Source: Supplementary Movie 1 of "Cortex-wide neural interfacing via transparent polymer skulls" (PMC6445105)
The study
The authors replace the skull over the dorsal cerebral cortex of mice with a transparent polymer implant ("See-Shell": a thin PET film bonded to a 3D-printed frame), and test whether it can be used for imaging the brain and for combining imaging with probes.

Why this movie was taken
It is part of the test of calcium imaging at the scale of the whole exposed cortex. A Thy1-GCaMP6f mouse, awake and head-fixed, is imaged through the implant with a standard wide-field epifluorescence microscope. The calcium indicator GCaMP6f is expressed in layer 2/3 and layer 5 pyramidal neurons and gets brighter when calcium rises, which is used as a sign of neural activity. No stimulus is described. The file opens with a title card; the fluorescence image shown is greyscale, with a clock in seconds that reads 299.4 s in the last frame. The frame rate and scale are not stated for this movie; the implant gives access to about 45 mm² of cortex.

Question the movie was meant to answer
Does fluorescence across the dorsal cortex change over time in an awake, head-fixed mouse, and if so, where and when?

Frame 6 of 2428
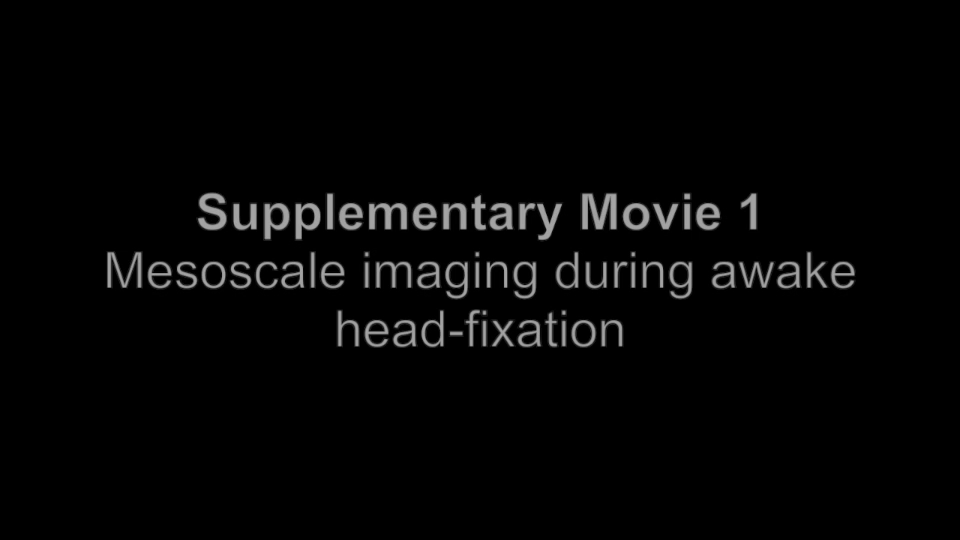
The dorsal cortex of an awake mouse is a sheet of sensory, motor and association areas in two hemispheres, and its pyramidal neurons talk to each other through local, long-range and callosal axons. In this Thy1-GCaMP6f animal, layer 2/3 and layer 5 pyramidal cells carry the indicator. When they spike or receive strong synaptic drive, calcium enters through voltage-gated channels and NMDA receptors, binds the calmodulin part of GCaMP6f and raises its fluorescence; pumps and exchangers then clear the calcium over some hundreds of milliseconds. Wide-field imaging pools somata, dendrites and axons from many cells, so each point will report population activity, weighted toward superficial neuropil, including layer 5 apical tufts.

With no stimulus described, any activity should be self-generated or tied to behaviour. In other awake mice, whisking, movement and arousal recruit broad, often bilaterally symmetric cortical patterns; whether this mouse does so is what the movie will test. Blood is a confound, because haemoglobin absorbs both excitation and emitted light, so vessel dilation can dim the signal slowly after neurons fire.

The cortex is not yet visible: the frame is a title card confirming only awake head-fixation, so its activity state remains unknown.

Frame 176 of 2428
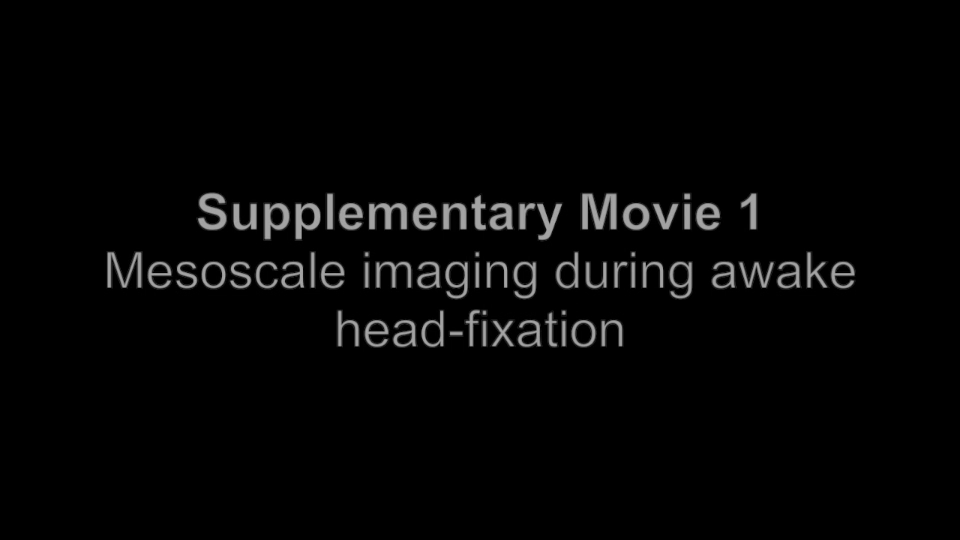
The cortex is still out of view, so this interval says nothing about how its pyramidal neurons are behaving; only the title card has brightened and faded again, and that change carries no GCaMP6f signal. The elapsed movie frames should not be counted as a quiet period of cortical activity.

What the card does tell us is the animal's condition: it is awake and head-fixed. From other work, the awake cortex has no single resting level, because cholinergic and noradrenergic input shifts with arousal and changes how readily pyramidal cells fire. Head fixation holds the skull still but leaves the mouse able to whisk, lick and move its limbs. When the cortex appears, its first fluorescence pattern will therefore mix indicator expression, resting calcium and overlying blood vessels, and only changes from that pattern could point to activity.

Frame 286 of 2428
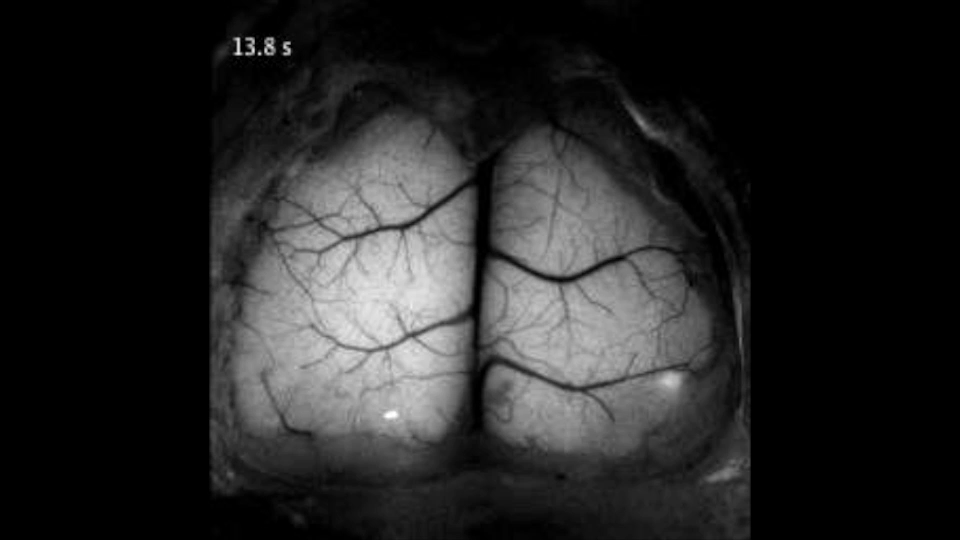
The pyramidal-cell populations of both hemispheres are already in a raised state of activity when the cortex comes into view, and they leave it together. From 0.4 to about 9 s, GCaMP6f over the central and anterior territories, probably limb and trunk sensorimotor cortex, stays some 20-30% above its later low level, much longer than the indicator's decay after one volley, so firing must be continuing or repeating. Between 9.2 and 10.4 s the signal falls by nearly the same fraction on both sides, fitting a loss of shared drive as movement or arousal eased. The left-hand hemisphere looks brighter throughout, but its resting fluorescence is higher, probably from illumination or expression; its relative change is no larger.

By 12-13 s the signal has sunk a few percent lower still. Fine surface vessels in the same territory have become darker against the tissue by roughly a tenth, and a large vein is slightly wider, so delayed hyperaemia probably adds absorption to the end of firing. At 13.8 s both hemispheres jump by nearly a fifth within one 0.6 s step, mainly along the medial and central cortex: a new, fast activation that blood volume could not produce. The small bright spots stay fixed and are probably not neural.

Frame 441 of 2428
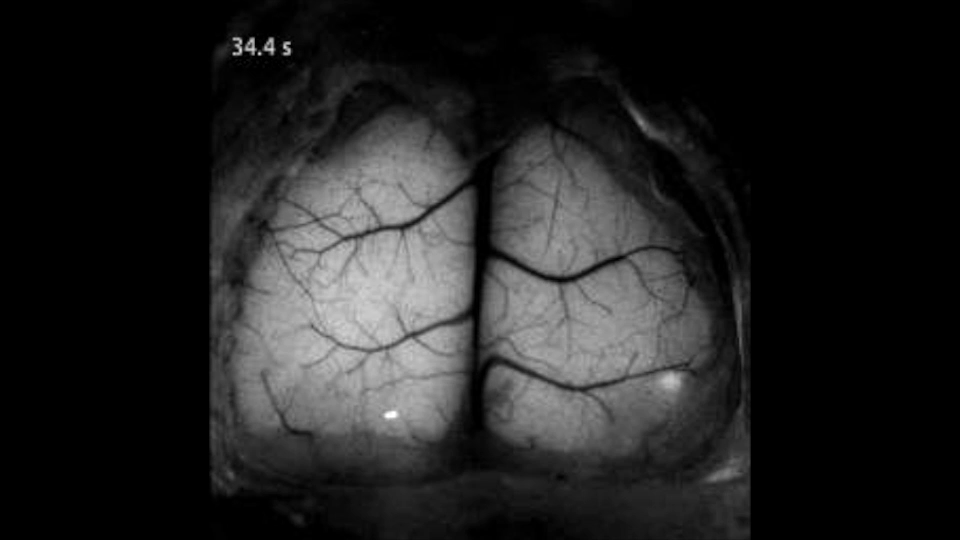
The pyramidal-cell populations show that the activation at 13.8 s was a short volley: GCaMP6f over central cortex is back at the low level by about 15 s in both hemispheres. Two more events interrupt this low state. At 18.4 s a second brief rise of about 12% appears on both sides and is gone within a second. From about 26.4 to 29 s the signal rises by 10-14%, again bilaterally, with its focus in medial-central cortex, and declines over roughly 3 s. The anterior and lateral parts of the territory take less part in these events than they did in the first 9 s.

Rise times at or below the 0.6-0.7 s sample step, and a similar relative size on the two sides, fit calcium entry during synchronous firing, driven by shared thalamic or neuromodulatory input and perhaps by callosal coupling. The 26.4 to 29 s event outlasts the indicator's decay after one volley, so it probably contains repeated or sustained firing. Small movements or postural shifts may trigger them, though behaviour is not shown. The low level between events keeps returning to nearly the same value, which argues against bleaching.

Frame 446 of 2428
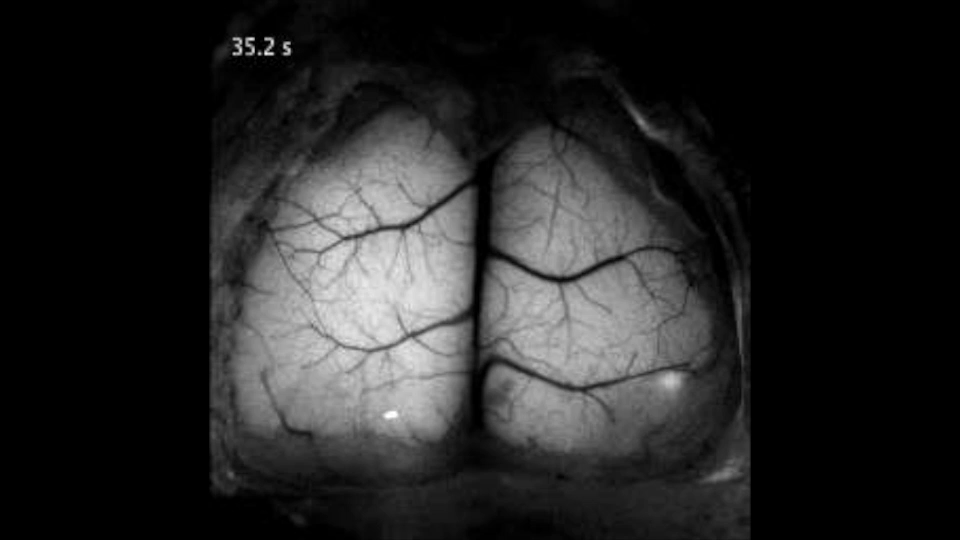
Pyramidal cells across much of both hemispheres become active together: GCaMP6f fluorescence rises between 34.4 and 35.2 s, by about 15% of its resting level in the central territory on each side. The gain is largest, about 20%, in the anterolateral part of the left-hand territory, in front of the anterior bridging vein, which is probably forelimb sensorimotor cortex; medial and posterior cortex also join. The left-hand side gains more in absolute brightness only because its resting signal is higher. The cortical margins change by just a few percent, which argues against a lamp change, and the large vessels stay in place.

So fast a rise fits calcium entry during synchronous firing and synaptic drive. A blood-volume change would usually develop over a second or more, and dilation would dim the cortex. The near-equal fractional gain on the two sides points to a common source, such as thalamic or neuromodulatory input, with callosal coupling probably adding to it, perhaps as the mouse moves or becomes aroused, but behaviour is not shown. No travelling front is resolved.

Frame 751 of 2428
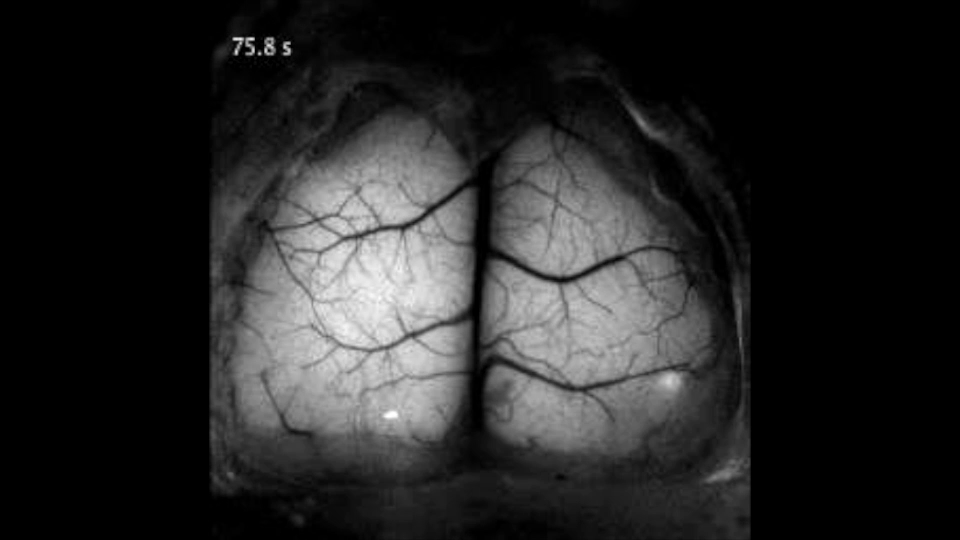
The pyramidal-cell populations end the 35.2 s activation within about 1.2 s, then pass through several short events before entering a held active state. Just after that volley, at about 36-37 s, fine surface vessels over the territory darken by nearly a tenth against the tissue and recover within a few seconds. That delay suggests functional hyperaemia, whose absorption of light peaks at about 1.4 s in awake mice given whisker stimulation (PMC5003860). A small event follows at 39.2 s, clearer ones reach about 15% at 46.4 and 49.8 s, and a weaker one lasts from about 53 to 54 s. Each appears in both hemispheres. At 46.4 s the medial-central core rises first, and the anterolateral and posterior cortex peak one 0.6-0.8 s sample later, hinting at an order of recruitment.

From about 55 to 72 s the populations stay near their low level. At 72.6 s GCaMP6f begins to climb, is some 20% up in both hemispheres by 73.2 s and has not fallen below about 15% by 75.8 s. That outlasts a single volley, so drive is probably continuing, perhaps because the mouse has started to move. Bleaching did not cause the earlier low level.

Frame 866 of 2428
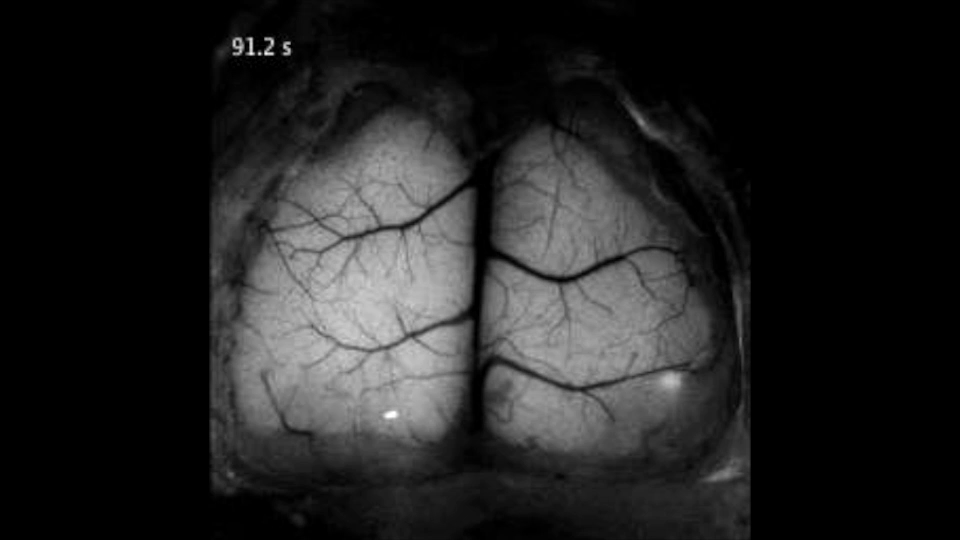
The pyramidal-cell populations of both hemispheres hold their active state and then leave it together. GCaMP6f over the central and anterior territories stays about 20% or more above the low level, peaks near 30% around 79.2 s and drops from 81.8 to 83.2 s, with almost the same fractional course on the two sides. Since onset at 72.6 s this is about 9 s of unbroken elevation, so firing and synaptic drive continued or repeated at short intervals, probably during sustained movement or arousal.

After the drop the central signal lies slightly below its resting level through 91.2 s. Fine surface vessels there remain several percent darker against the tissue than at rest, and a large vein is slightly wider. Lingering hyperaemia therefore probably explains part of this undershoot, although reduced firing could too.

While the limb territory is low, frontal cortex does the opposite: its signal climbs from about 84 s and reaches some 14% on the left at 91.2 s, with a weaker rise across the midline. These are probably premotor or anterior motor cells engaged by a different input or behaviour, because blood absorption or lamp drift would not brighten one region as another dims.

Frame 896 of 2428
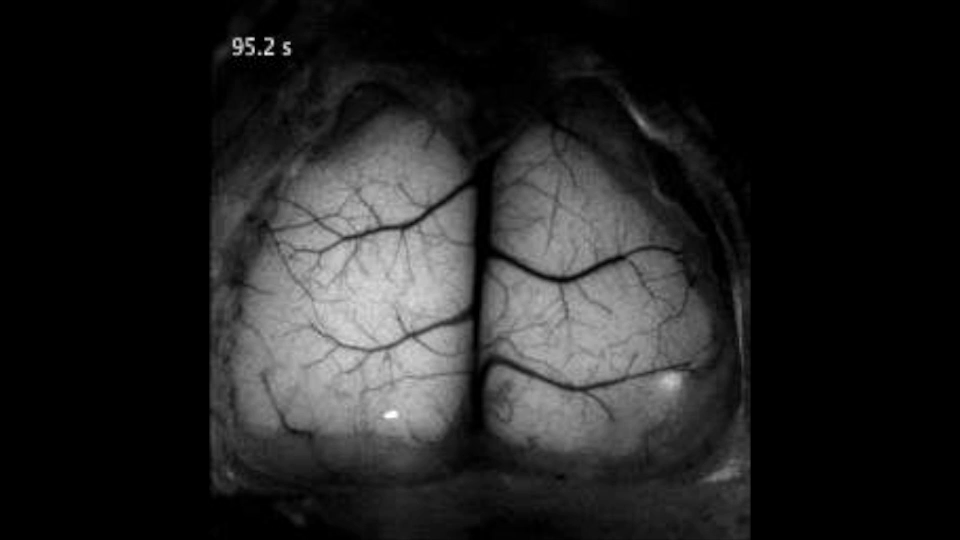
Pyramidal cells in the central territories of both hemispheres become active together again, this time in a brief burst rather than a held state. Their GCaMP6f signal stays at its low level from 91.8 through 93.8 s, is up by about 17% on each side at 94.6 s and has mostly fallen by 95.2 s. The gain centres between the two bridging veins in probable limb/trunk somatosensory cortex and its counterpart across the midline, with anterior and posterior cortex joining. Frontal cortex, which had stayed about 10% raised up to 93.8 s, does not share the jump and is near its low level by 95.2 s, so frontal and limb networks act separately here.

Rise and decline each take no more than about 0.8 s, as expected if a short volley of firing and synaptic drive lets calcium in and pumps and exchangers then clear it. Blood volume would usually change more slowly. The margins hardly brighten, which argues against a lamp flicker. Shared thalamic input and callosal coupling probably recruit both sides, perhaps with a small movement, though behaviour is not shown.

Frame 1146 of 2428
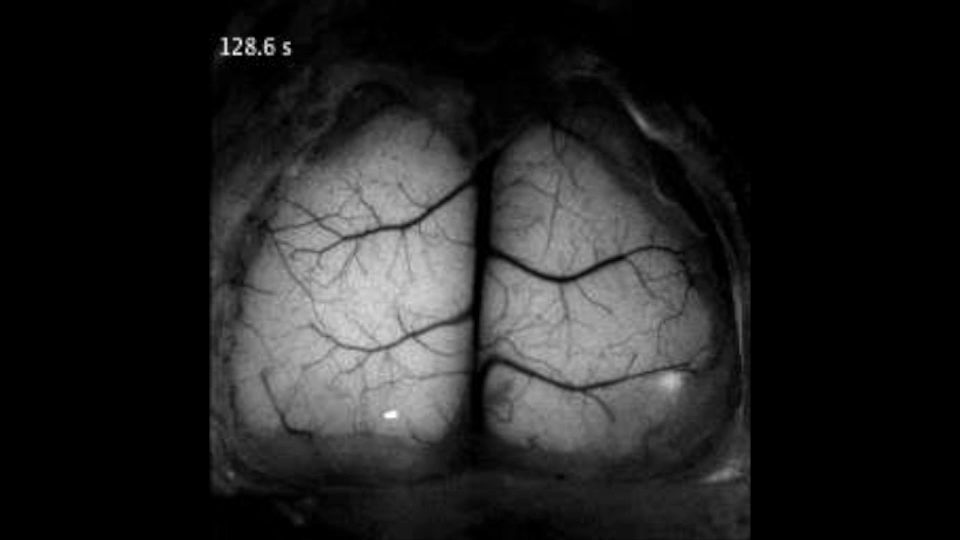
The pyramidal-cell populations stay mostly near their low level, with a few small and local changes in place of a cortex-wide activation. Around 99 to 99.8 s the left lateral cortex, probably whisker-related somatosensory cortex, is up by about 8-9%, while the central core and the other hemisphere gain only a few percent. Around 111.8 s lateral cortex is slightly brighter and medial-posterior cortex slightly dimmer than usual, a difference close to ordinary fluctuation. At 117.8 s a brief event lifts medial-central cortex by about 10% on the left and 7% on the right and is over within a second, and posterior cortex follows one sample later. By 127.8 to 128.6 s the medial-central core of both hemispheres is up again by about 6-7%, with little gain laterally.

Changes of place rather than overall level are hard to explain by bleaching or lamp drift. They probably reflect different thalamic and corticocortical inputs engaging neighbouring areas in turn, as whisking, posture or internal state changes. They are separate events, with no continuous movement of activity from lateral to medial cortex.

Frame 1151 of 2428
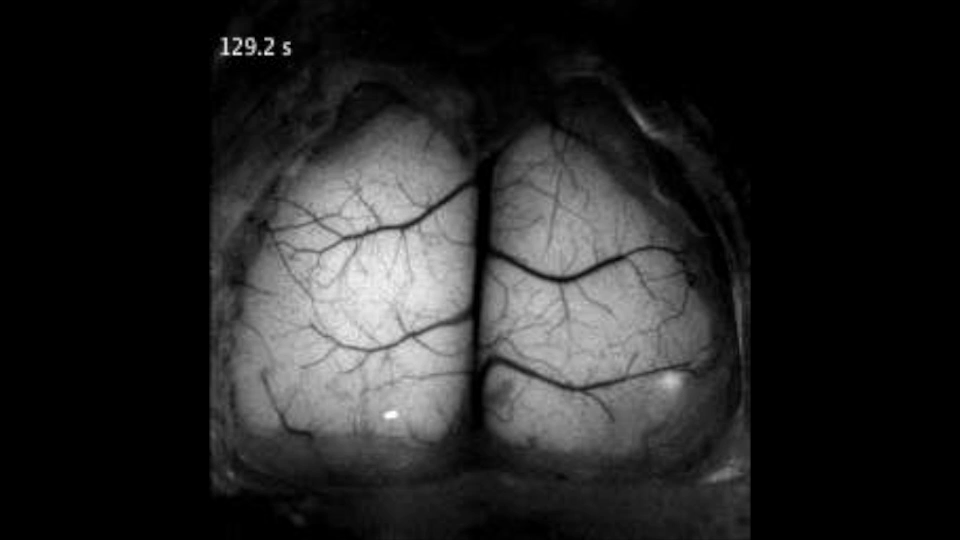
Pyramidal cells in the central territories of both hemispheres enter another fast joint activation. GCaMP6f rises within one 0.6 s step from about 6% to 22% above its low level on the left and from 7% to 18% on the right, so calcium is entering as many cells fire or receive synaptic drive together. Cortex in front of the anterior bridging vein gains as much as the core on both sides, and posterior, probably visual, cortex joins more weakly, by 14% on the left and 9% on the right. The medial-central cells that were mildly active at 128.6 s become part of the larger event.

This is the same probable limb/trunk and forelimb territory that activated at 35.2 and 94.6 s, which strengthens the case for one repeatedly recruited bilateral network, perhaps driven by shared thalamic input during a small movement. The speed makes blood volume an unlikely cause. The mild medial rise may have been its early phase, with recruitment then spreading outward, but one sample step cannot distinguish a spread from separate inputs. Whether the activation is brief or held is not yet known.

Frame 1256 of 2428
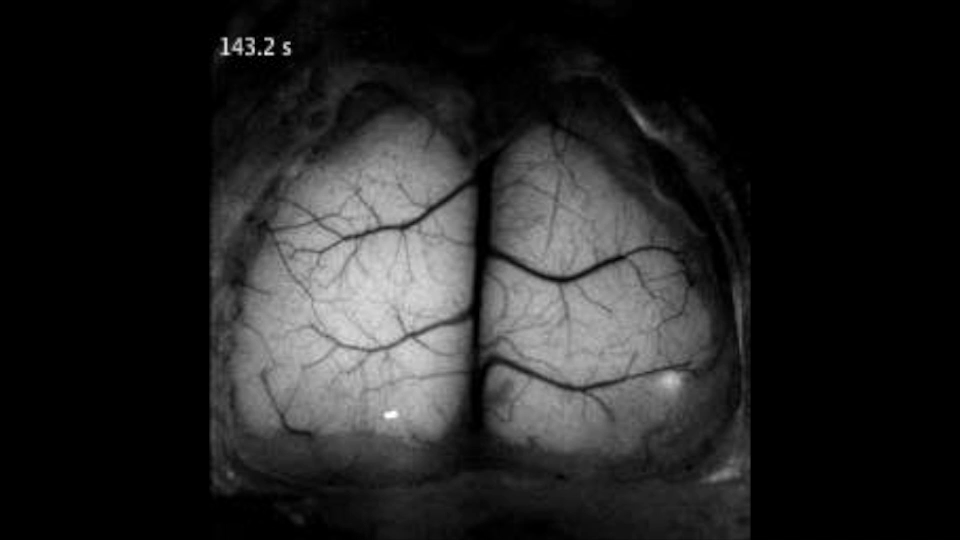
The pyramidal cells do not hold their joint activation. GCaMP6f in the central core of both hemispheres halves within 0.6 s of 129.2 s and is near its low level by about 130.5 s, so the event was short, like the burst at 94.6 s and unlike the state held from 72.6 to about 82 s. A brief volley, probably of thalamic and recurrent cortical drive, would let calcium in, and pumps and exchangers would clear it in this time. The anterolateral part of the left-hand territory is the exception: it is still about 10% up near 131 s and returns by about 132.4 s, so firing there, probably in forelimb cortex, seems to outlast the core by a second or so.

The populations then stay quiet, apart from small fluctuations, until about 142 s. At 143.2 s the central and anterior territories are up by about 9-11%, on both sides at once. A step shared by the hemispheres and confined to this network suggests returning population activity rather than fading blood absorption, but whether it will grow is not yet visible.

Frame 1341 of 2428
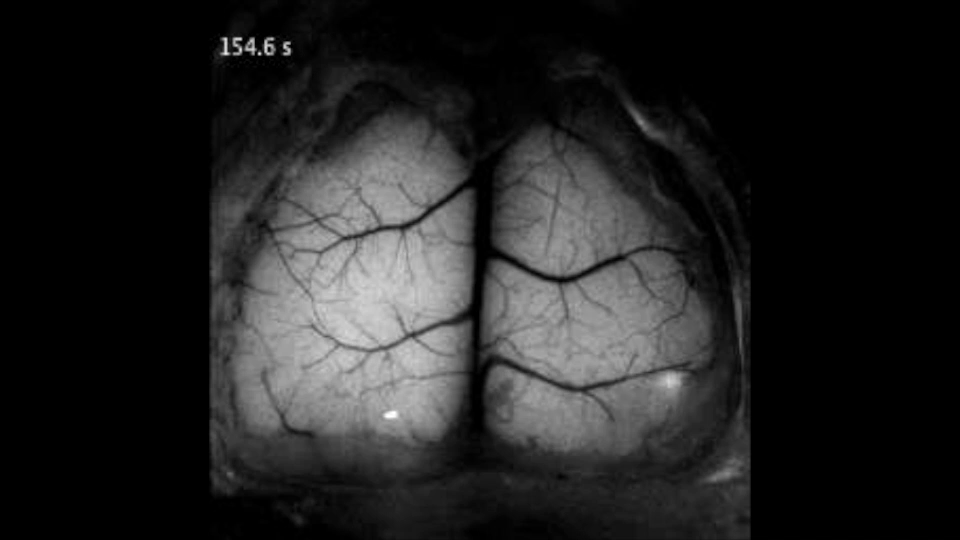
The pyramidal-cell populations of both hemispheres enter a second long active state, now reaching far into posterior cortex. At 144.0 s GCaMP6f is about 20% up in the central territories and slightly more in left posterior, probably visual and retrosplenial, cortex. It eases until about 146 s, when posterior cortex falls almost to its low level while the central and anterior cells stay active. A second surge peaks at 148.6 s, near 28% in both central territories and some 28% and 23% in left and right posterior cortex. Posterior activity then wanes first, anterior cortex peaks last, near 151.2 s on the left, and the whole network falls steeply by 152.6 s and is within a few percent of its low level by 154.6 s.

Roughly 9 s of elevation outlasts GCaMP6f decay many times over, so firing continued or repeated. The changing balance between posterior and anterior cells argues for several inputs, perhaps movement-related drive to limb areas with bouts of visual or arousal-related drive behind, although behaviour is not shown. Fine vessels are again slightly darker after the drop, so delayed hyperaemia probably adds to the last dimming.

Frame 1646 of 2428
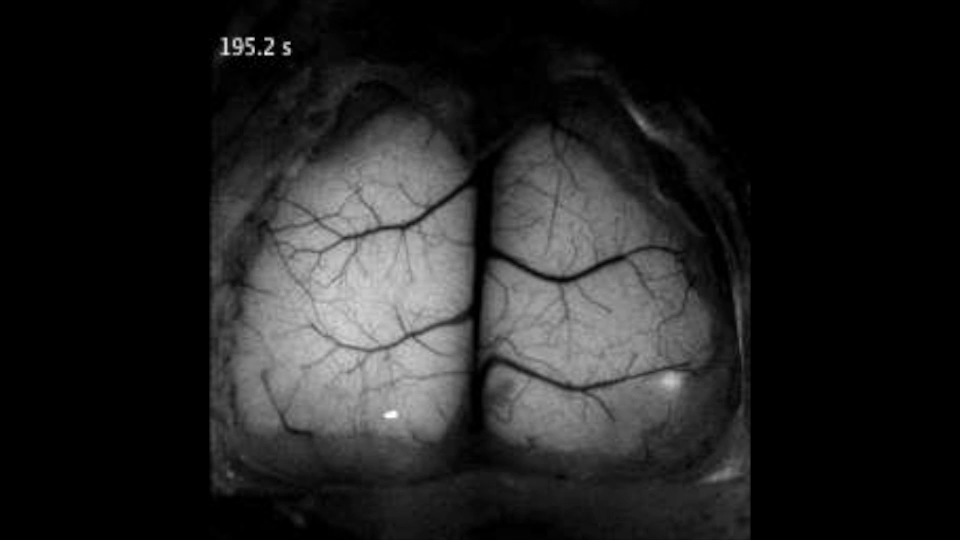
The pyramidal-cell populations stay near their lower level of activity, with no joint activation like those at 35.2 or 129.2 s, but the quiet is broken by small, brief events. Central GCaMP6f rises by about 7-9% around 160.0, 170.0, 176.0 and 184.0 s, usually for a second or so and on both sides together, or about a third of the size of a full activation. They probably reflect partial recruitment of the same bilateral network by weaker drive.

The period also informs the end of the long state. Left posterior cortex stays about 8-10% up until about 155 s, after the central cells have subsided, and central GCaMP6f reaches its lowest value near 161 s. Fine vessels over the core are a few percent darker than at rest at first and recover by the end of that decade of seconds, so lingering blood absorption probably contributes at first. From then on the low level is steady, with ongoing firing and calcium clearance roughly in balance, and it matches the low level of the first minute or so, which argues against appreciable bleaching.

The mouse may simply have been quieter; behaviour is not shown.

